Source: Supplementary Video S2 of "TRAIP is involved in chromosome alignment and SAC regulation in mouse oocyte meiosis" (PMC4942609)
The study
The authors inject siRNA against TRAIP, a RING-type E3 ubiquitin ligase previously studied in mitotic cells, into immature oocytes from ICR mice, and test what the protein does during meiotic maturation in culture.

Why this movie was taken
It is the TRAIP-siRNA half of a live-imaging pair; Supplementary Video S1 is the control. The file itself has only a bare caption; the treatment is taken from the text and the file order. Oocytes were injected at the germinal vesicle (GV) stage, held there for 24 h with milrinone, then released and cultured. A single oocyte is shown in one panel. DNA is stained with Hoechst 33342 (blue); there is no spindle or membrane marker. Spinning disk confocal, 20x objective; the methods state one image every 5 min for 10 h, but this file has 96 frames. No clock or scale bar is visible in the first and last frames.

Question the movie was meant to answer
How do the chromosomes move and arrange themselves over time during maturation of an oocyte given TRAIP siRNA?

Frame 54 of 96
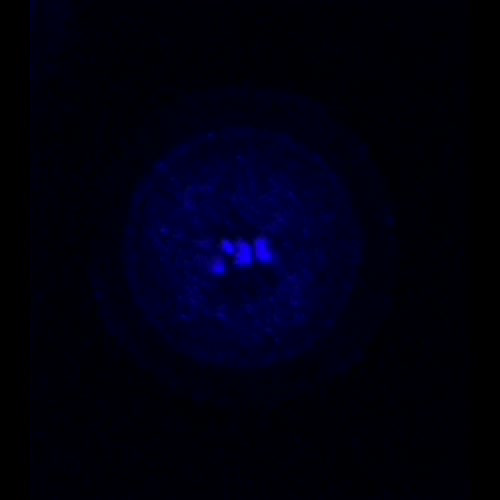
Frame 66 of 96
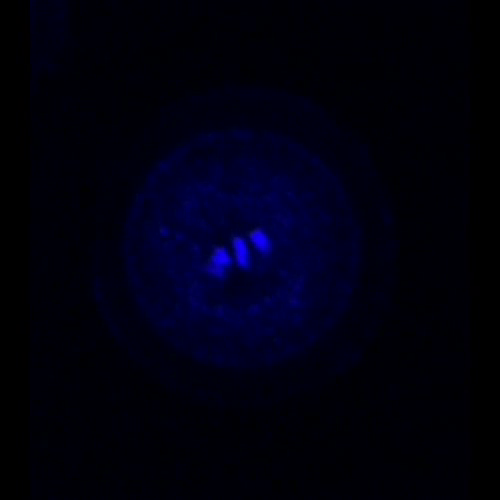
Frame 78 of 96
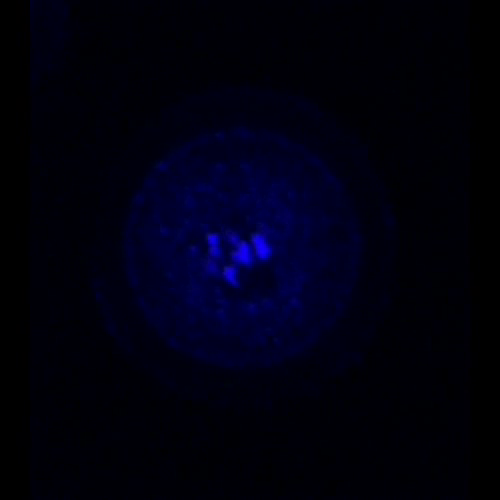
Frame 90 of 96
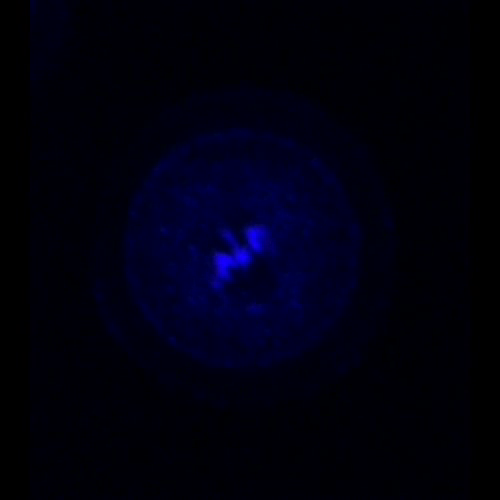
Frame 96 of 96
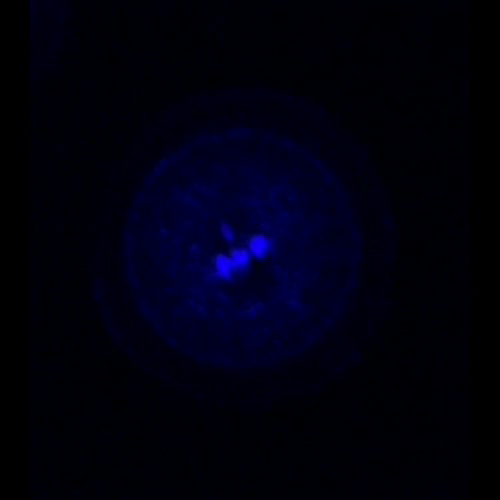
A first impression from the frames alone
A thin chromatin arm persists for many frames, then parts as a rod, possibly a homologue separating early. Seen: the final rod has a long history. A faint projection lies on the same side of the middle mass from about frame 75, keeps a similar slant through 93, thins at its base, and is detached at 96. Inference: besides an unaligned whole bivalent, it could be a stretched bivalent whose homologues came apart while the rest stayed aligned, or one arm under prolonged pull. A thin link that lasts and then breaks fits chromatin under tension better than a free chromosome drifting by. Hoechst alone cannot distinguish these, and the thin base may be blur.

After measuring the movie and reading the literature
A chromosome drifts off the oocyte's plate
In one mouse egg given TRAIP siRNA, a thin rod of DNA sticks out of the chromosome row for over an hour and then lies clear of it; it could be a single poorly aligned chromosome, and the paper's own figure already marks it with arrows.

What cannot be tested comes first. The movie has no kinetochore or spindle label and no depth, and it stops two frames after the event. It cannot say whether the rod is a whole bivalent, one homologue or a fragment. This is one event in one oocyte.

What is seen: late in the movie the chromosomes form three main masses, and a thin arm projects from the middle one, away from the dark zone. It is hinted at in frames 75-76, clear from 77-79, present to 94, and free as a rod in 95-96, well above noise and drift.

The first reader's account of a link that thins and then snaps is only partly borne out. The base does not thin steadily: its weakest point reads 121 at frame 87, 125 at 90, 170 at 92, 131 at 94, then 86 and 72. Its width hardly changes. The arm lengthens mainly because the mass moves, and it turns by over 20 degrees. One measurement favours tension: as the base opens, the tip jumps outward 4 pixels, the largest of 14 steps.

Other pieces in this cell also part and rejoin: 4 of 4 partings that I measured closed again. They were chosen by eye, only 2 were as deep, and in a flat image a rejoined piece may not be the same chromosome. In the control movie no side arm ends clear of the plate (0 of 1), although a piece at the plate's end links and unlinks. With one oocyte each, nothing follows about TRAIP.

My best guess, at about 60%, is one poorly aligned chromosome that touched or overlapped the mass and moved off. Overlap without contact may account for the apparent link. Early separation of homologues remains possible at about 15%. It is known in aged mouse oocytes (PMC4507009); its published movement criterion could hardly be met in two frames.

The source paper already shows the event. Figure 6 marks this arm at 9:00 and the freed rod at 10:00 as a dissociated chromosome, and the text says a subset of chromosomes left the plate. The 10:00 panel probably postdates the file, since it shows a spot below the row that frames 95-96 lack; the rod is still apart there. Figures 2 to 5 give population context, including weaker Mad2 and securin, but follow no live arm. What is left as new is the arm's history alone. Labelled kinetochores in 3D through anaphase would decide.

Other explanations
Stretched bivalent whose homologues part early (about 15%). For: lasting contact, growth in length, turn towards the normal of the row, parting within one frame with an outward tip jump of 4 px; hyperstretched bivalents can lose visible chromatin between homologues (PMC4507009). Against: the base does not thin steadily; 4 of 4 other measured partings closed. The published mark of separation, consecutive movement then over 10 um displacement within 15 min, was not seen, but only 2 frames remain, so it could hardly have been met. Young oocytes there had 0 of 167 errors, without TRAIP knockdown.

Overlap or focus only, never in contact (about 18%). For: arm and base brightness fluctuate (121-170), z sampling unknown. Against: tip and centre shift as the gap opens, so focus alone is not enough for the parting, though it could explain the apparent link.

Arm under pull that broke, or a DNA-damage fragment (about 5%). For: gammaH2AX at GV after knockdown (Fig. 2E). Against: no sign of breakage; untested here.

Noise, drift or splice: excluded by contrast, persistence and frame differences.

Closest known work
Nearest: PMC4942609 (source, opened): same oocyte, same arm and rod marked as dissociated. Left as new: only the frame-by-frame history (about 16-18 frames of contact, fluctuating base, parting at 94-95), which identifies no mechanism.
PMC4507009 (opened at passages): kinetochore tracking shows bivalents hyperstretching then separating into univalents before anaphase I in aged mouse oocytes; the mechanism the first reader proposed. Differs: aged mice, 3D, labelled kinetochores, no TRAIP.
PMC8586017 (opened at passages): misaligned chromosomes in metaphase I of Cenp-V-null mouse oocytes; different gene, no lasting arm in the passages read.
PMC5342138 (abstract opening only): Spc24 knockdown, misalignment and Mad2 loss.
PMC2615114 (abstract opening only): threads joining oscillating chromosomes in Drosophila oocytes; a lead only.

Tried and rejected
My earlier statement of 'no clear recoil' is withdrawn: the tip steps outward 4 px at parting. Axis fit before frame 79 is unreliable because ring-like chromatin fills the window. Normalised saddle is uninformative when the arm has no peak of its own, so absolute values are given. The upper blob (apart in 22-36, near 1 at 52) and the upper-left piece (0.33-0.69 in 44-54, then 1.00) also joined the masses, but were not counted as reversals because they were not first joined in the traced frames. DNA share cannot tell bivalent from univalent (clipping, unknown z). Fig. 6 matching was by eye; no figure file in the sandbox, and its intervals do not fit frame numbers evenly for 7:00. Its 50 um bar would make the oocyte about 100 um wide, so an assumed 75 um oocyte gave the scale. Searches found no other TRAIP oocyte imaging study.

